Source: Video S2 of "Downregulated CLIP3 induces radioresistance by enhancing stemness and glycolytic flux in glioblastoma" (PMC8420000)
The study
The authors use human glioblastoma cell lines, patient-derived glioblastoma stem-like cells and mouse xenografts to study how tumour cells respond to ionizing radiation (IR), looking at the proteins Spy1 and CLIP3, stem-like properties and glucose metabolism.

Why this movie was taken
It is one of six live-cell movies of the glucose transporter GLUT3 in two glioblastoma lines (U87MG and T98G), each untreated, irradiated or treated with CLIP3 siRNA. This one is U87MG after IR (6 Gy X-rays). The cells stably express GLUT3-GFP, shown here in greyscale: bright signal is GLUT3-GFP. Single panel, mostly one cell, on a glass-bottom dish at 37 °C, LSM 800 confocal microscope. The movie has 99 frames; no clock or scale bar is visible in the first and last frames, and the frame interval and the time since irradiation are not stated.

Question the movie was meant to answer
Where is GLUT3-GFP in a U87MG cell after irradiation, and does its distribution or movement change over time?

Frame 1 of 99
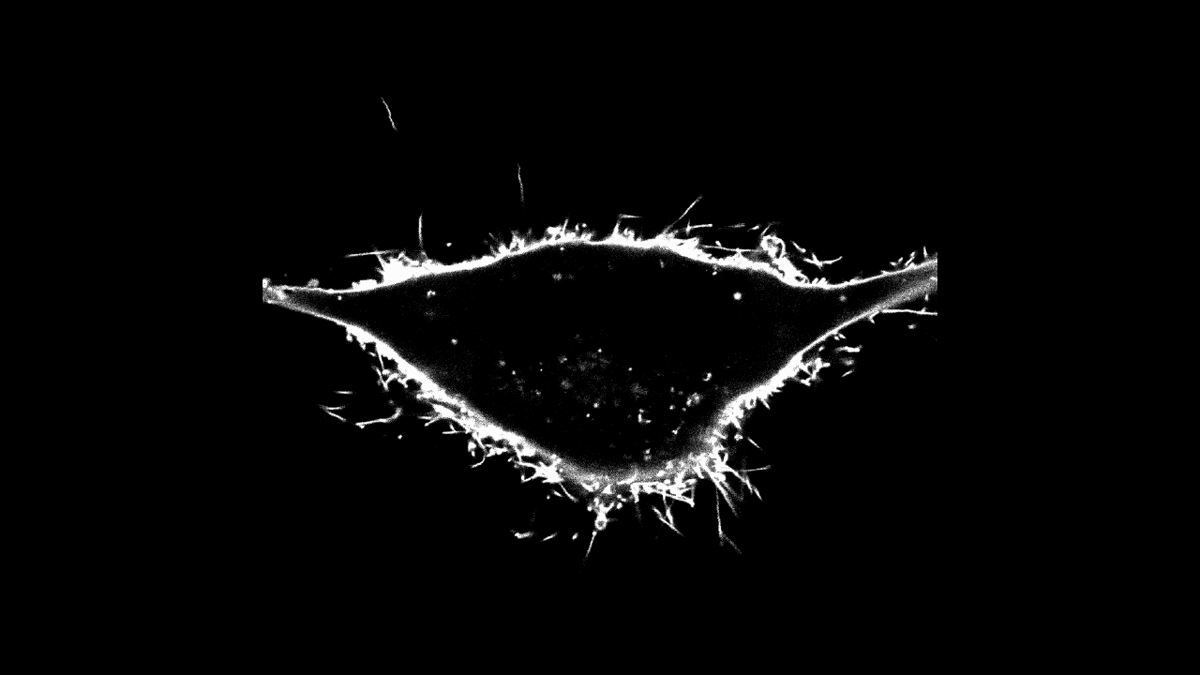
This U87MG glioblastoma cell carries most of its visible GLUT3-GFP at the surface, where a transporter must sit to bring in glucose. GLUT3 is a high-affinity facilitative carrier: it lets glucose run down its gradient into the cell, and glycolysis keeps that gradient steep by phosphorylating the sugar. In other work, GLUT3 in neurons passes through Rab11-positive recycling endosomes on its way to the surface [PMC4297405], and CLIP3 has been linked to GLUT4 trafficking in adipocytes. The experiment asks whether irradiation shifts the balance between surface and endosomes for GLUT3.

Six grays have already been delivered, so this frame is a post-irradiation state, not a baseline. The cell is spread and spindle-shaped, with two tapering processes that run out of view. The body shows no general blebbing or fragmentation, though one small blurred bulge sits on the left process. GLUT3-GFP outlines the plasma membrane and fills a dense fringe of filopodia, microvilli-like projections and probably retraction fibres; detached-looking threads probably leave the optical plane. Inside, a smaller pool sits in scattered puncta and a few ring-like vesicles, mostly on one side of the cell body, probably endosomes or lysosomes beside an unlabelled nucleus. The rim is saturated, so surface dominance cannot be quantified. One frame also cannot say whether these vesicles are being internalized, recycled or newly delivered, or whether radiation caused this pattern.

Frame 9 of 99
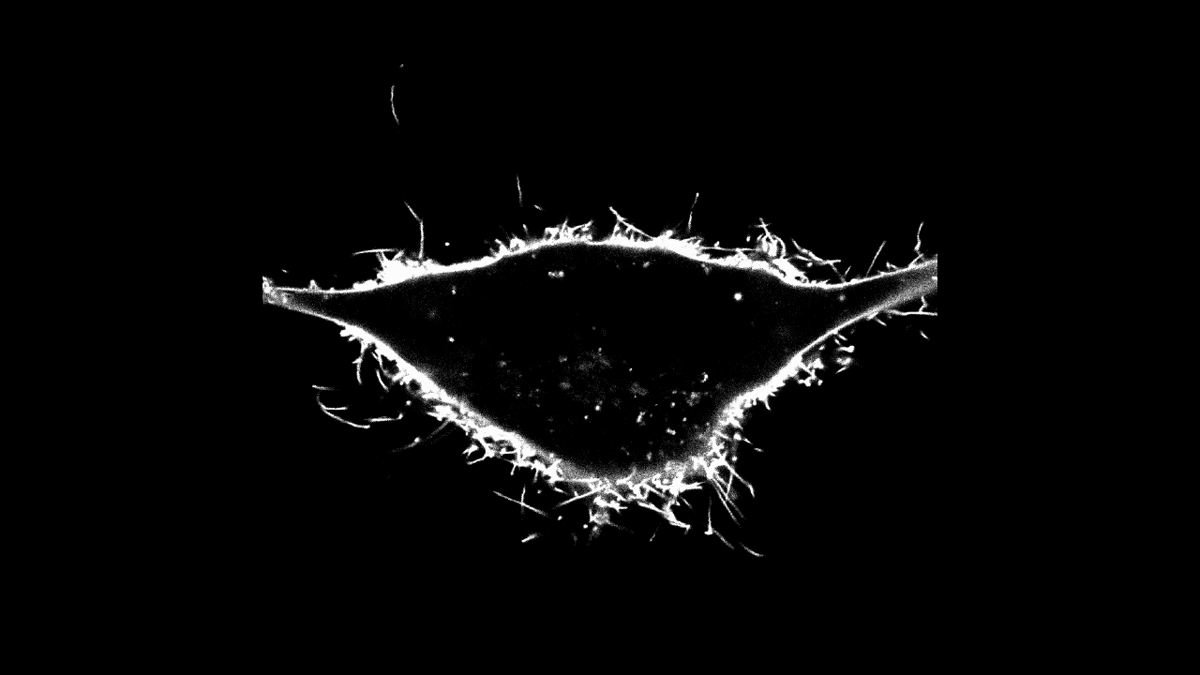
The cell keeps its GLUT3-GFP mainly at the surface while remodelling the membrane fringe that carries it. The cell body's outline and both processes barely move, but the thin protrusions bend, swing and change their visible length from frame to frame. Long threads fan out from the broad lower margin, and those off the lower-left flank curl into arcs. In other cells, filopodia sweep and coil because their actin core twists [PMC8960877]; such active bending probably contributes here, along with passive swaying and movement through the thin optical section. Such mobility makes firmly anchored retraction fibres less likely for these threads. GLUT3 probably marks them simply because it spreads through continuous plasma membrane.

Most of the internal pool is calmer: the bright punctum near the right shoulder holds its place, while some smaller puncta shift or change brightness, such as a pair near the lower margin. One vesicle behaves differently. Under the upper margin near the left shoulder, it slides parallel to the membrane toward the middle of the cell, covering about three of its own diameters. That fits transport along a microtubule, though cytoplasmic flow is possible. It neither leaves nor reaches the surface visibly, so no net GLUT3 internalization or delivery is evident.

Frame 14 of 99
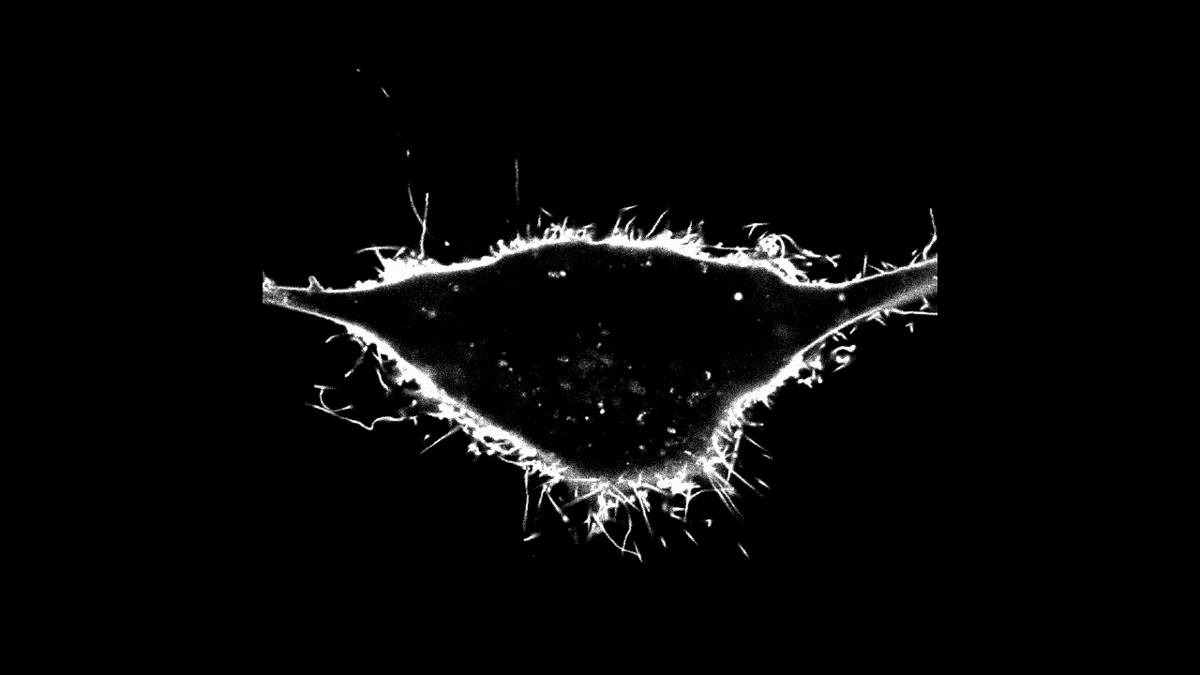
The cell keeps reworking its protrusions while its body and its surface-dominated GLUT3-GFP pattern stay put. Above the left shoulder, the isolated distal thread seen before is now joined by a dotted trail to a protrusion rooted in the plasma membrane. This supports the idea that such threads are parts of one very long filopodium-like extension weaving through the optical section, rather than shed fragments. On the left process, the small bulge lengthens into a hollow finger lined by GLUT3 membrane, so it is wider than a filopodium and more like a bleb or membrane fold.

Below the broad margin, individual threads appear, swing and vanish between neighbouring frames, and a looped one comes into view only at the end. That abruptness fits sweeping into the section better than growth by actin polymerization at the tip, though either could contribute. A vertical thread off the lower left margin persists once it appears, so some protrusions are steadier, perhaps because their tips adhere.

Inside, the brightest punctum and the crescent-shaped vesicle hold position while fainter puncta flicker. One isolated punctum in the left part of the cell moves about three of its own diameters toward the cell middle, so at least some endosome-like vesicles are being transported. It does not start from or end at the surface.

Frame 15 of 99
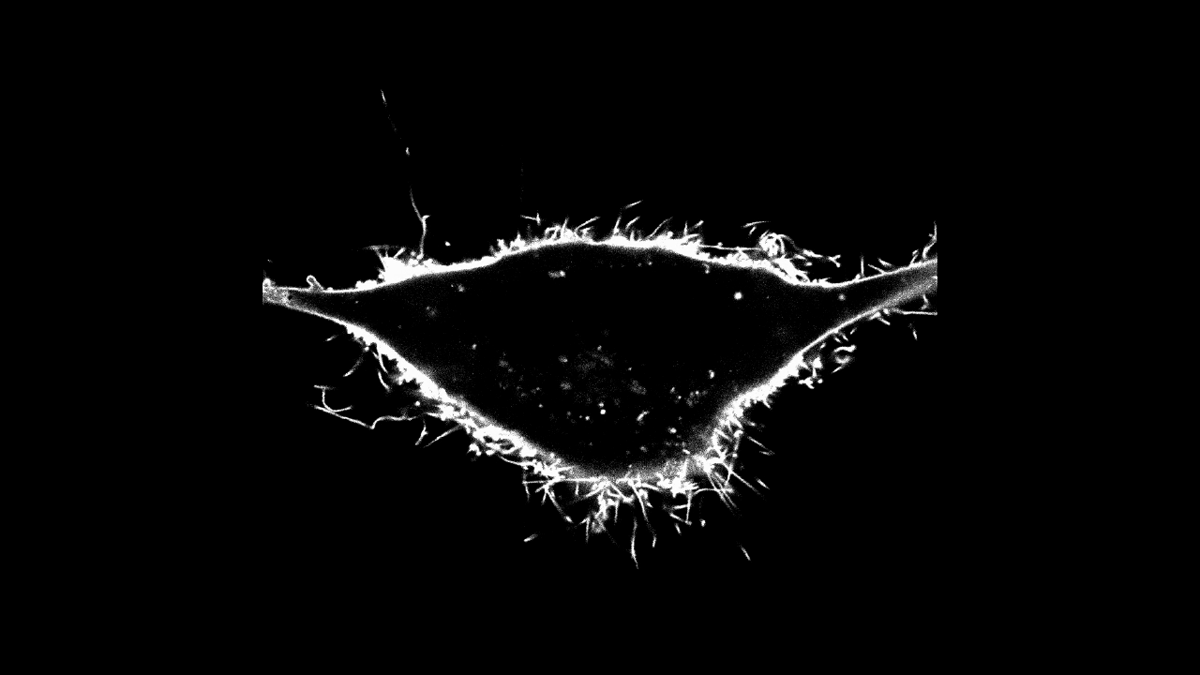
The cell keeps moving its GLUT3-GFP-bearing protrusions over a body and internal pool that barely change. The vertical thread off the lower left margin, which I had called steadier, is now only a short stub, so its persistence was brief. The short segment just beyond its former end stays in place; it may be an adhered tip or a separate protrusion.

Beneath the broad margin, the looped thread loses most of one arm while a neighbouring long thread remains. Such one-frame losses fit tilting out of the optical section, although rapid retraction cannot be excluded. Above the left shoulder, the long dotted extension still lines up with its rooted protrusion, supporting their continuity.

The bright punctum, the crescent-shaped vesicle and most central puncta hold position, with only slight flicker. The endosome-like pool therefore gives no sign of a burst of GLUT3 uptake or delivery accompanying the protrusion movements.

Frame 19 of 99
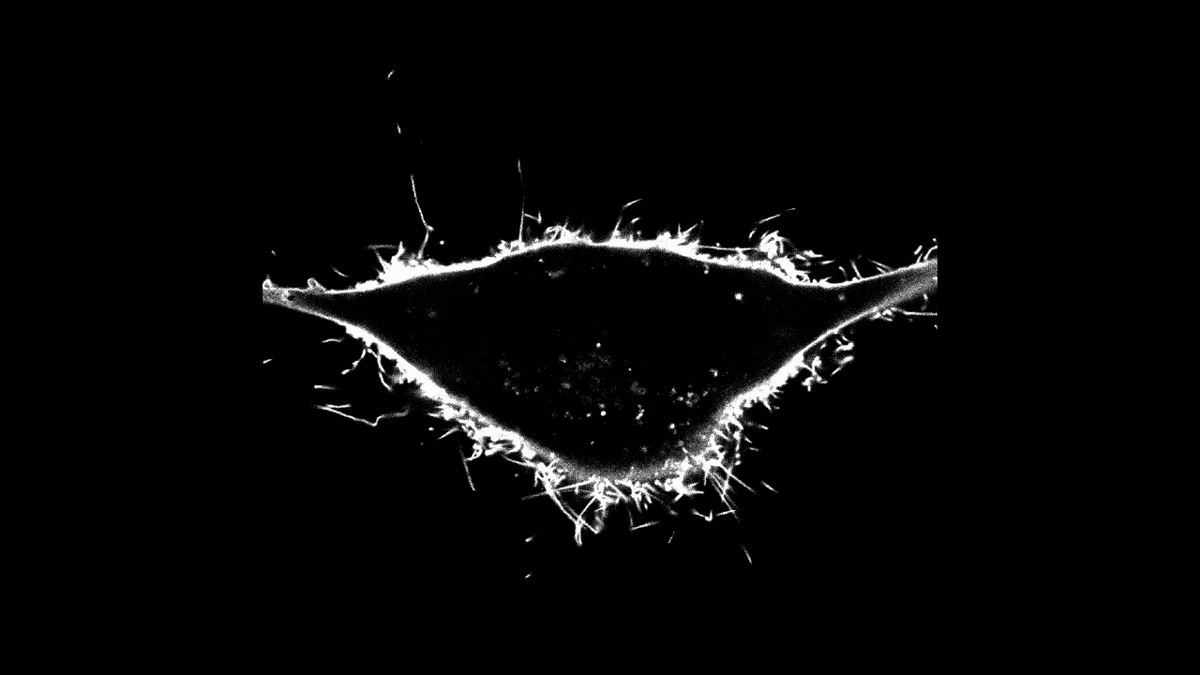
The irradiated cell keeps swinging its long protrusions through the optical section while its body and GLUT3-GFP distribution hold steady. On the upper margin, a second long filopodium-like extension shows mainly as isolated distal pieces, then appears as a nearly continuous thread reaching the plasma membrane. Seeing the far part before the base argues against growth from the margin and favours an existing protrusion tilting into view. The left-shoulder extension bends and its distal segments shift, while its kink near the base stays nearly in place.

Below the broad margin, one long thread curves and then drops out of view, while threads to its left come to meet in a V that lasts into the current frame. They may be adhering or tangled, or simply crossing.

Inside, the brightest puncta stay put, and the crescent-shaped vesicle and a small cluster to its right change outline slightly, probably through tumbling or focus. The two vesicles moving in the left part of the cell continue toward its middle: the one under the upper margin gains about two more diameters and dims, and the isolated one below it advances a little and is then lost. Leaving the section would explain both changes. Transport within the cytoplasm is thus visible, but exchange with the surface is not.

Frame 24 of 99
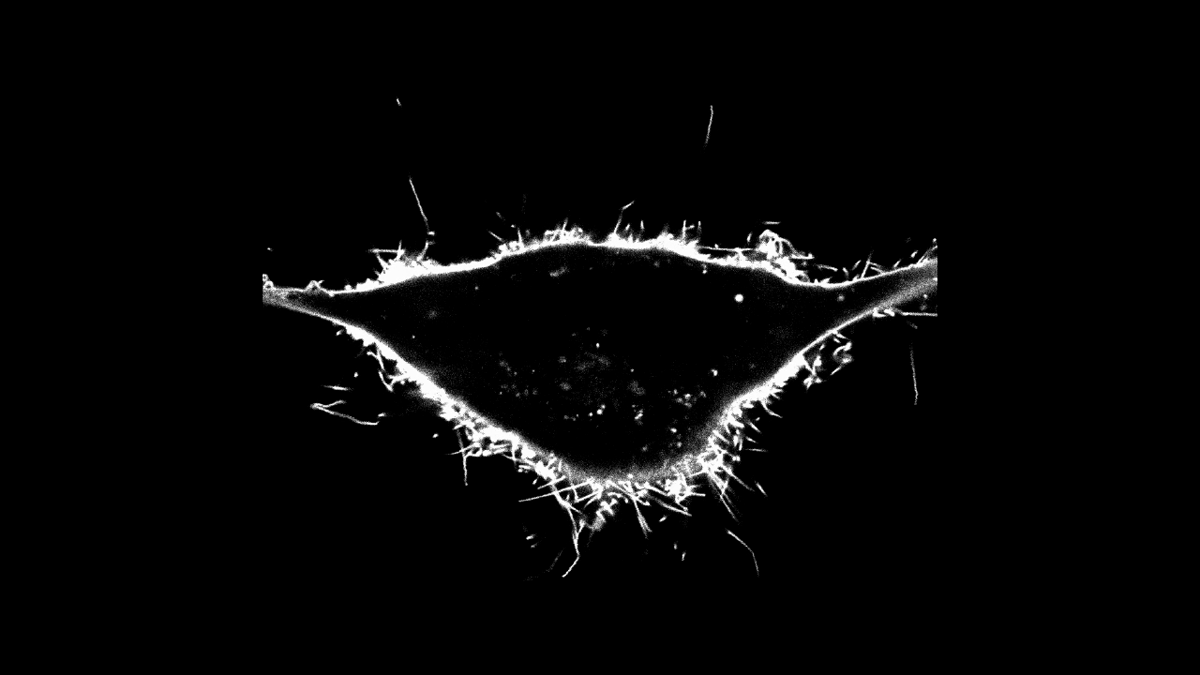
The irradiated cell keeps its GLUT3-GFP at the surface while its long protrusions separate and swing. Below the broad margin, the threads that met in a V come apart: the left one has a curled tip, then reaches farther outward over successive frames and ends in a bend, while a neighbouring strand appears beside it and fades. The V was therefore a crossing or brief contact, not a lasting tangle. The stepwise lengthening fits uncurling and gradual entry into the section, though tip growth by actin polymerization could contribute.

On the upper margin, the second long extension leans over and is lost from view within a few frames. A thread far beyond that margin and another beneath the right process appear abruptly and persist, probably parts of protrusions whose bases lie out of plane.

Inside, the brightest puncta hold position; the one near the right shoulder brightens modestly, and a central one gains a fainter neighbour. Small focus shifts could explain both, so they do not establish GLUT3 uptake or vesicle fusion.

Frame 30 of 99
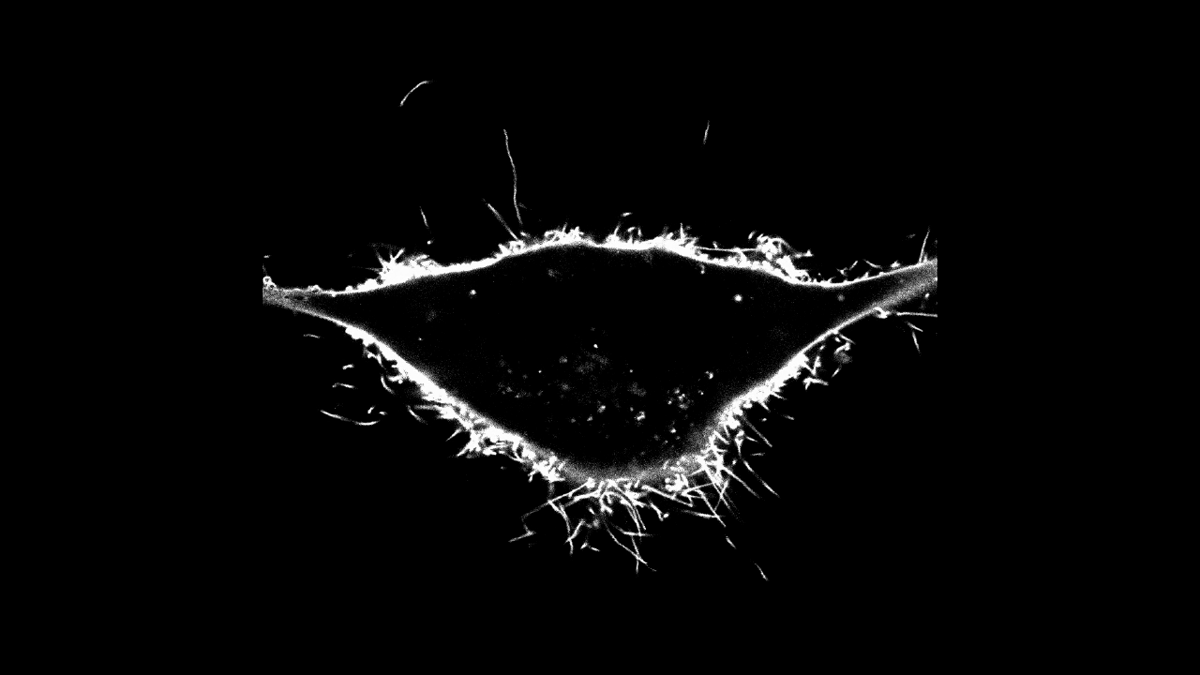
The irradiated cell keeps its GLUT3-GFP on the surface, while its long protrusions move through the optical section independently of one another. On the upper margin, a long thread appears first as an isolated distal piece and then as a nearly complete, kinked extension approaching the membrane, again favouring tilting into view over growth from the base. Meanwhile the left-shoulder extension is reduced to a short segment, and a distant arc appears, nearly vanishes and returns.

Below the broad margin, a central thread lengthens over successive frames and then shows a fork-like end, either crossing filopodia or a true branch. Tip growth by actin polymerization could contribute here. The thread beneath the right process, which I had called persistent, shrinks to a short piece.

Inside, the bright punctum near the right shoulder dims again, supporting focus fluctuation over GLUT3 accumulation. Clustered puncta shift locally, probably by jostling, without visible net traffic to or from the surface.

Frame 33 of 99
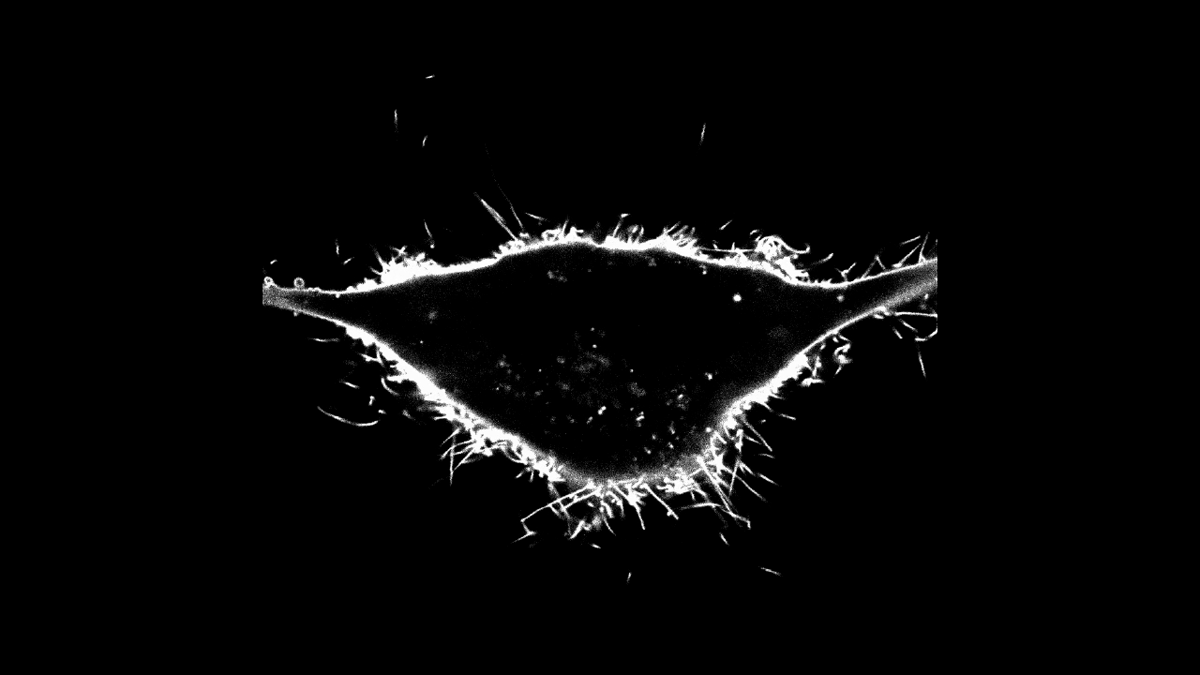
The irradiated cell still holds its GLUT3-GFP mainly at the surface, and these frames show that apparent protrusion loss is often movement out of the section. The long thread on the upper margin leans outward from a nearly fixed base, then dims along most of its length. Retraction would instead shorten it, so tilting out of plane is likelier. Below the broad margin, the fork-ended thread abruptly loses its middle while small pieces remain farther out. The fork therefore looks more like crossing filopodia than a true branch, while a kinked neighbour keeps its shape.

Beside the left process, a small GLUT3-lined ring appears and becomes clearer, close to where an earlier hollow bulge had sunk back. It may be a tiny bleb, a membrane fold or a curled protrusion; the cell body shows no general blebbing.

Inside, the vesicle that had travelled under the upper margin near the left shoulder shifts slightly and disappears, and a punctum near the lower right margin brightens. Local endosome movement or focus could explain both; neither establishes exchange with the plasma membrane.

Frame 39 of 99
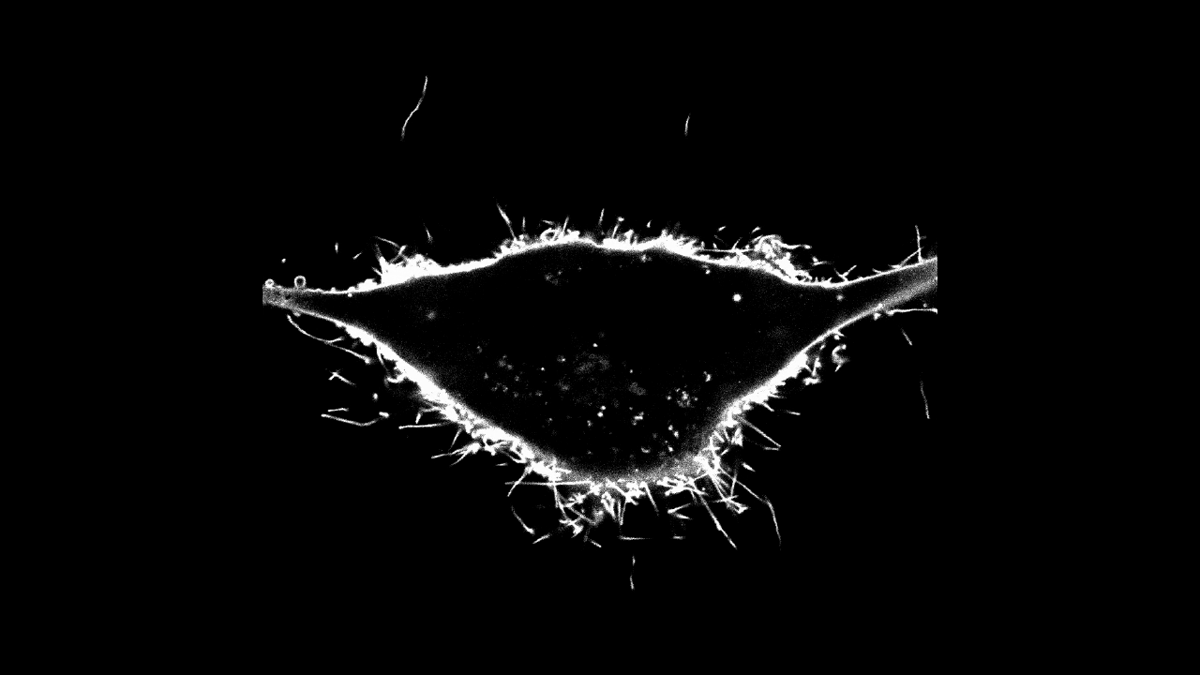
The irradiated cell keeps its GLUT3-GFP mainly at the plasma membrane, and its long protrusions continue to sweep through the optical section. Far beyond the upper margin, separate short pieces lengthen and then join into one sinuous thread, the clearest sign yet that such fragments belong to a continuous filopodium-like extension rather than shed membrane. Nearer the margin, another extension is briefly long, then drops to a stub.

Below the broad margin, a thread lying almost along the membrane reaches progressively farther sideways, so swinging into plane or actin-driven tip growth could both contribute. Beyond it, angular segments appear together and soon fragment, which fits passage through the section better. Under the left process, a curved thread is revealed over several frames.

The small GLUT3-lined ring beside that process keeps its size and place, making a rapidly expanding or retracting bleb less likely. Inside, the brightest puncta stay put, while a central pair changes its relative orientation, probably through local jostling. No net surface-endosome exchange is evident.

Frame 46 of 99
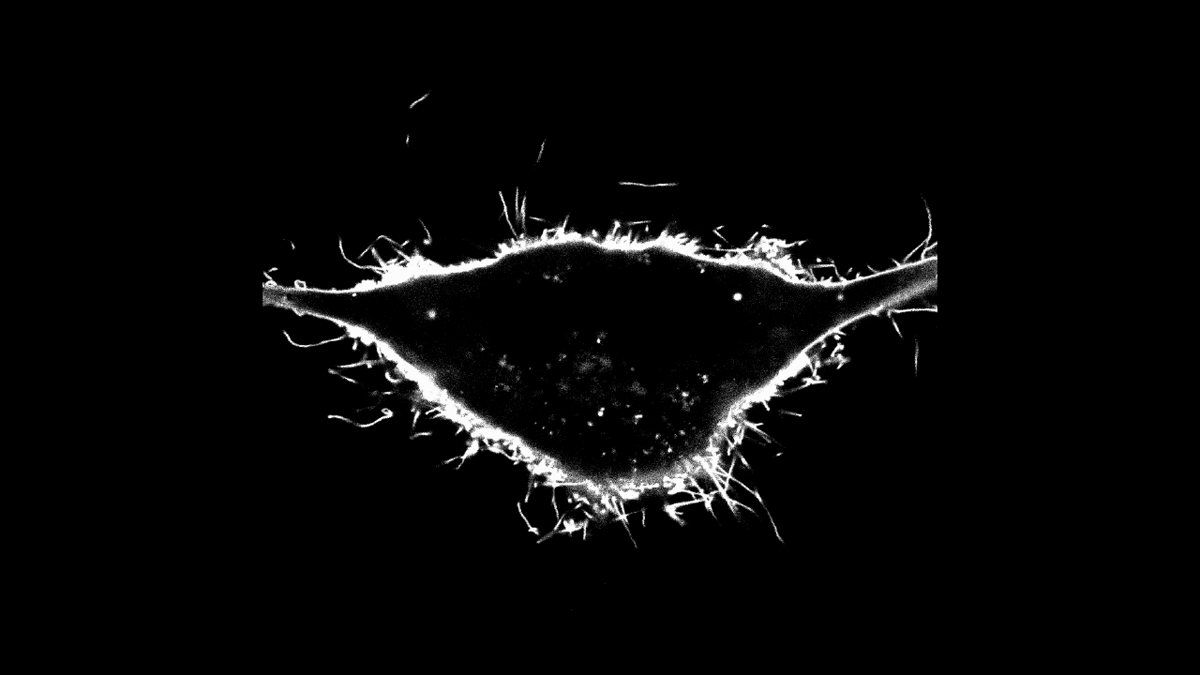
The irradiated cell keeps GLUT3-GFP mainly on its plasma membrane while its long protrusions pivot and bend around a steady body. Beyond the upper margin, a short segment lengthens as more of the thread enters the section, then turns from steep to almost parallel with the margin while keeping much of its length. That progressive rotation is swinging of an existing filopodium-like extension, probably driven by forces at an unseen base or by passive motion in the medium. The sinuous thread to its left breaks into pieces along its former path, fitting partial exit from the section. A lower-left thread curls into a small loop at the end nearer the cell.

The ring beside the left process persists but looks smaller and flatter at the end, through deformation or focus.

Inside, the brightest punctum stays fixed. The left-shoulder punctum becomes clearer, whereas several near the lower right dim. These opposite changes fit local movement or focus better than a coordinated wave of GLUT3 uptake or delivery.

